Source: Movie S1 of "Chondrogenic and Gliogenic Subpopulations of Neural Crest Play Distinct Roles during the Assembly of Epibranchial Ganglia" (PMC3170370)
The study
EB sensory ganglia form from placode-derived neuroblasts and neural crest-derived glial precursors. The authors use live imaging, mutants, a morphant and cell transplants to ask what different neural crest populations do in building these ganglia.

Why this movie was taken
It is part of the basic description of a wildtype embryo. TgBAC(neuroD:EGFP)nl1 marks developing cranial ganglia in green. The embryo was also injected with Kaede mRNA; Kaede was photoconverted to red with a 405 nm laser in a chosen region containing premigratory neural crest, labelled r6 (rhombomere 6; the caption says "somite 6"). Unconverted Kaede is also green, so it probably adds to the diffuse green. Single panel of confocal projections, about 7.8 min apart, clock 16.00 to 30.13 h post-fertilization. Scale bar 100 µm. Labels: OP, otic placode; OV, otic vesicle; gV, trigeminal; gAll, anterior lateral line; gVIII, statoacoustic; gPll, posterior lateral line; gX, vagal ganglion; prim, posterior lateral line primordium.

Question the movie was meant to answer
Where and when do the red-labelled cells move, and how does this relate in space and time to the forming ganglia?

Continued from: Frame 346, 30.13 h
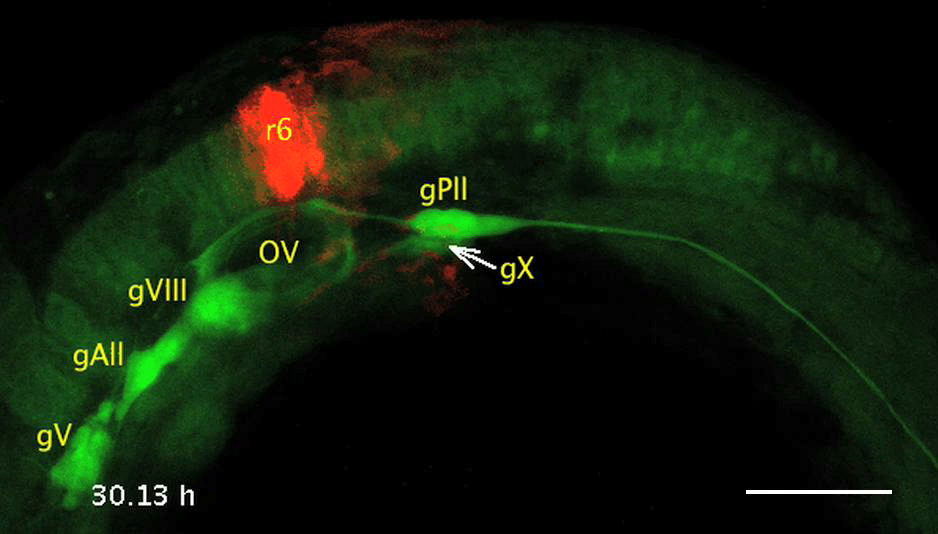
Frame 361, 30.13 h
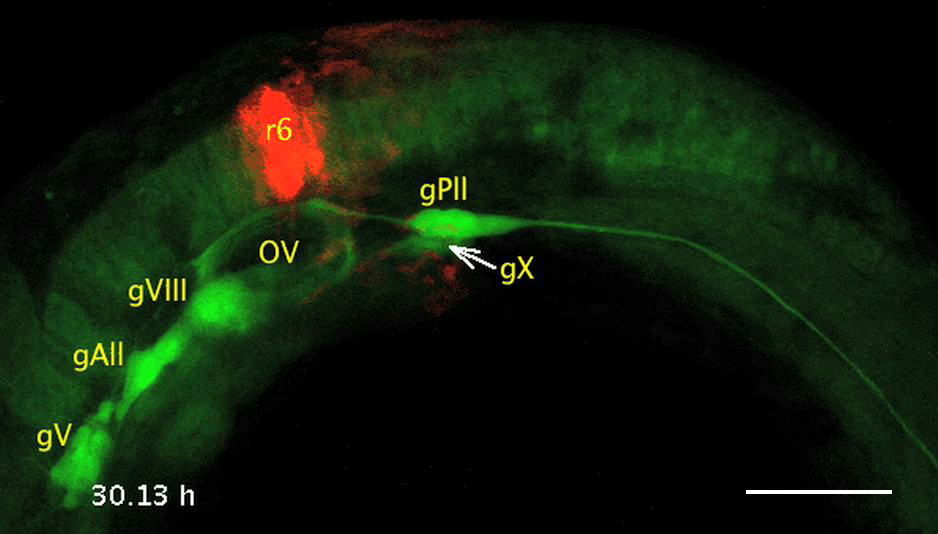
No biological time passes here: the clock stays at 30.13 h and every cell and axon keeps its place, so this is the final state held on screen and says nothing about whether migration or growth has stopped.

In this end state, r6-level crest cells that left the hindbrain behind the ear lie in two main places. Sparse cells remain along the posterior lateral line ganglion's central root and anterior end, and a looser group lies beneath the newly visible vagal ganglion and along its taper toward the otic vesicle. The movie therefore shows crest alongside the lateral line ganglion as it assembles and sends out axons, and at the vagal site about eight to nine hours before neuroD-positive cells become faintly, then clearly, visible there. That order would allow crest to guide vagal neuroblasts or supply later glia, but testing either would need crest removal or glial markers.

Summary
Placodal neuroblasts build the sensory ganglia, marked by neuroD:EGFP, while r6-level neural crest, tracked with converted Kaede, migrates among them. At 16 h the trigeminal ganglion is already compact, and a converted tongue reaches down behind the otic placode. Crest streams ventrally there by 17.7 h, then turns posteriorly by 19.1 h as the posterior lateral line ganglion (gPll) condenses beside it. By 20.3 h the crest has split into a ventral group beneath gPll and an upper group at its anterior end. The anterior ganglia send out processes at this stage, and the otic lumen widens.

From about 20.7 h gPll shows a central root in the corridor crest already occupies. Its peripheral axons follow and enter the lateral line primordium, whose front moves away at up to about 70 µm/h; the nerve reaches the edge of the field by 24.5 h, then becomes one tight cord. Upper crest repeatedly forms and breaks files along the root, while ventral crest loosens and dims without much advance. A faint band appears just above this ventral group from about 28.0 h, and the vagal ganglion is visible there at 29.1–29.3 h.

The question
The movie answers partly: clearly for the main route and order, not for fate. Converted cells leave the hindbrain behind the ear (16.00–17.73 h), pass beneath and in front of gPll as it condenses (19.07–20.27 h), and precede its visible central root (about 20.7 h). Ventral crest occupies the future gX site roughly eight to nine hours before neuroD-positive cells appear there (20.27 h against a faint band at 28.0 h and a distinct bulge at 29.1 h). Crest therefore arrives before gX but alongside gPll. Converted signal overlaps gPll twice (21.3–22.3 h and from 26.9 h) and later crosses the boundary with gX, but projection may superimpose depths. The movie shows neither glial differentiation nor guidance, and unconverted crest is not tracked separately.

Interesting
1. Ventral crest stays near gPll from about 20 h, reshaping but scarcely advancing. It could be held by local cues at the future vagal site, though dimming may hide cells that left. I am moderately sure. Single-cell tracking in depth, with crest or placode ablation, would test this.

2. Upper crest files on the central root form and break repeatedly (23.07, 24.27, 27.20 h). Glial precursors may be sampling axons before stable association. The rearrangement is fairly certain, its meaning is not. A sox10 or foxd3 reporter and gPll ablation would show whether the files need axons.

3. A thin, dim converted layer on the dorsal surface stays nearly fixed while the hindbrain block shifts forward by very roughly 90 µm (20.27–30.13 h). It is probably labelled skin over moving neural tissue, though dorsal crest is possible, so not every converted cell outside the block should be counted as crest. I am moderately sure. Individual optical sections with a krt4 skin reporter would decide.

